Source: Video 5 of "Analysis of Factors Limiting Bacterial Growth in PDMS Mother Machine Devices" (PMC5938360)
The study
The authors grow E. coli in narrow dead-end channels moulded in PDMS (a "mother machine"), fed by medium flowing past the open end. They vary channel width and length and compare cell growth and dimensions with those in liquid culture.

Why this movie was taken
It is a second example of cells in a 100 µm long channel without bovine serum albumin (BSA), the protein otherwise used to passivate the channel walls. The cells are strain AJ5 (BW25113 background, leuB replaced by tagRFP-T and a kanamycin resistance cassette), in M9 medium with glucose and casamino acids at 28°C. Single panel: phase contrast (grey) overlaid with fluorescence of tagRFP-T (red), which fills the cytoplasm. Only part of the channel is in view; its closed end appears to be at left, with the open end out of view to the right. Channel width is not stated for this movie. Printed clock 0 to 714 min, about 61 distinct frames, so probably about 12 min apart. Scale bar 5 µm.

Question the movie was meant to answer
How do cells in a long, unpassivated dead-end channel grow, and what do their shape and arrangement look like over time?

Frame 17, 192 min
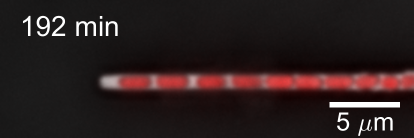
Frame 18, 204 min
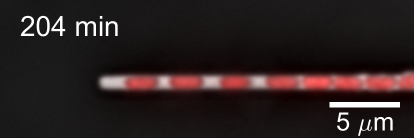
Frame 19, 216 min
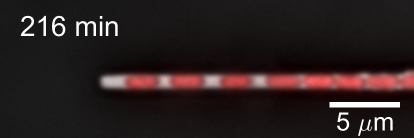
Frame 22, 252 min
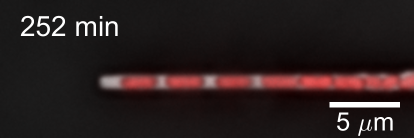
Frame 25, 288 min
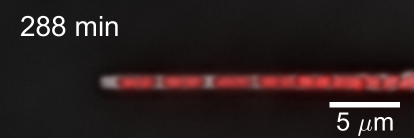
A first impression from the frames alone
The fluid drawn in by a slide seems too small a meal to pay for the growth that follows. After a slide, the visible gaps total very roughly 5 to 8 µm of channel length, and the first four cells together later add on the order of 2 µm at similar width. Fluid volume is therefore only a few times the new cell volume. Established order of magnitude: E. coli dry mass is a few hundred g per litre of cell, while M9 media usually hold only a few g per litre of sugar and amino acids (this recipe's concentrations are not given). One filling should then fall short by tens of times. Inference: this argues against the notes' simple reading of a slide as a one-off feeding pulse. Growth would need continuing diffusion through a loosened column, fewer competing cells after expulsion toward the mouth, stored reserves, or release from mechanical inhibition. It also predicts that growth fades as the column re-packs, not when the imported fluid is used up.

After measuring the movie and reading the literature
Fluid pulled in by slides cannot feed growth
When the jammed row of bacteria suddenly slips, the medium that fills the new gaps holds, by our estimate, less than a tenth of the food needed for the growth that follows, so food must come from elsewhere; the source paper had already concluded that squeezing, not hunger, stops these cells.

What limits growth cannot be tested in these movies: none changes the medium, traces exchange or shows the channel mouth. What can be tested is whether the fluid drawn in by a slide could pay for the growth after it. It could not, in 6 of 6 gapped episodes across four movies.

In the main movie the row slides twice. Gaps up to the fourth cell total 5.8 and 7.1 µm; the first four cells then gain 3.1-3.5 µm and, in the 66 min before the film ends, 2.8 µm, more than the 2 µm first read. The paper gives the missing recipe, 0.5% glucose and 0.2% casamino acids, or 7 fg/µm3. With an assumed yield of one half and 300 fg dry mass per µm3 (a check supports the latter), need exceeds supply about 12-31 times, and 4.5-84 times over a wide range of assumptions. Other movies give 23-62 times after about an hour. Channel height and widths are nominal or blurred.

This shows less than it seems to. Any gap that fills with cells needs tens of times what its own medium holds. By the paper's constants small molecules cross 100 µm in seconds (inference). The authors already argue that nutrients do not limit these channels, that compressed cells had access to them, and that growth restarts within six minutes. Figure 5 and Supplementary Figure 5 plot this for sister movies. Only the arithmetic is left as new.

Several measurements do not fit neatly. The prediction that growth fades on re-packing is not cleanly supported. Elongation does fade, mostly as cells 1 and 2 begin to touch, but some slowing comes earlier, and at equal remaining gap the two slides differ in rate. Packing and loss of imported fluid also coincide. My transport estimate fails to reproduce the paper's 50 µm figure and would allow starvation in a very tight row.

Volume is also a poor stand-in for mass. In 4 of 6 episodes length outruns red early, as if stored material were expanding, akin to compressed yeast. In 2 of 6 red keeps pace with volume. Red goes on rising after packing in the main movie and Video 6 but plateaus in Videos 4 and 7. Slow maturation and uncalibrated overlays leave this open.

Video 8, with BSA, loosens gradually and has no comparable slide. Overall: a correct estimate that rules out one filling as the main food supply, and agrees with a conclusion already in the source paper.

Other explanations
1. One filling as the main supply: about 2%. Against: short in 6 of 6 episodes; would last about 6 min while growth runs 66 min or more.
2. Expansion of material stored during compression supplies part of the early volume gain: about 30%. For: length outruns red early in 4 of 6 episodes (main 1 and 2, Video 4 slide +22% length, +6% red; Video 6 +21%, +3%); yeast store dry mass under pressure. Against: in 2 of 6 (Video 7: volume +21%, red +24%; Video 4 first gaps: +25%, +24%) red keeps pace with volume; tagRFP-T matures slowly; the overlay is not calibrated and red tracks the phase level.
3. Loosening restores diffusion to a starved packed row: about 15%. For: points listed against the best explanation. Against: cells widen while packed (main, Videos 4 and 7); paper reports restart within 6 min, unlike starved cells.
4. Fewer competitors after expulsion: not testable, mouth out of view. In slide 1 upstream cells moved back inward (301 to 286 px, f19-30).
5. Display, focus or boundary artefact for the gaps and lengths: about 3%. Rates hold over two signals and three thresholds, with wider spread once gaps are small.

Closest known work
PMC5938360 (source; opened) is nearest: same phenomenon, same conclusion. Left as new: only the bolus arithmetic and its repeat in 6 of 6 episodes.
PMC11809470 (passages read): yeast dry mass density rises linearly with growth-induced pressure because synthesis continues in constrained volume; nearest to rival 2, different organism, no release burst in the passages read. It cites a bacterial study of confined growth (bioRxiv 2024.09.20.614086), not opened.
PMC13170230 (passages read): S. aureus in submicrometre channels, deformation inhibits growth, nutrients stated sufficient; no slide in the passages read.
PMC3699654 (passages read): E. coli about 28% dry by mass, supports 300 fg/µm3.
PMC12106844 (title and abstract only): mechanical versus nutrient limits in surface colonies.

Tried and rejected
Splice or duplicate frames as cause of the slide. First kymograph used wrong rows, redone. Wrong cell matching at slide 1: red of first four cells agrees within 4%; Video 4 agrees within 2% if the pre-slide boundary is px 163, but boundary choice is partly free; Video 6 is ambiguous. Gap closure as a clock for bolus use versus packing: not discriminating, since filling a gap both displaces fluid and packs the row. Cell 1 slowing while wholly uncontacted: not supported, the gap to cell 2 was partly closed by 324-360 min. 'Red keeps rising for hours after packing' as a general claim: rejected; it holds in the main movie and to the end of Video 6, but red plateaus in Video 4 after frame 22 and plateaus then falls in Video 7 after frame 26.

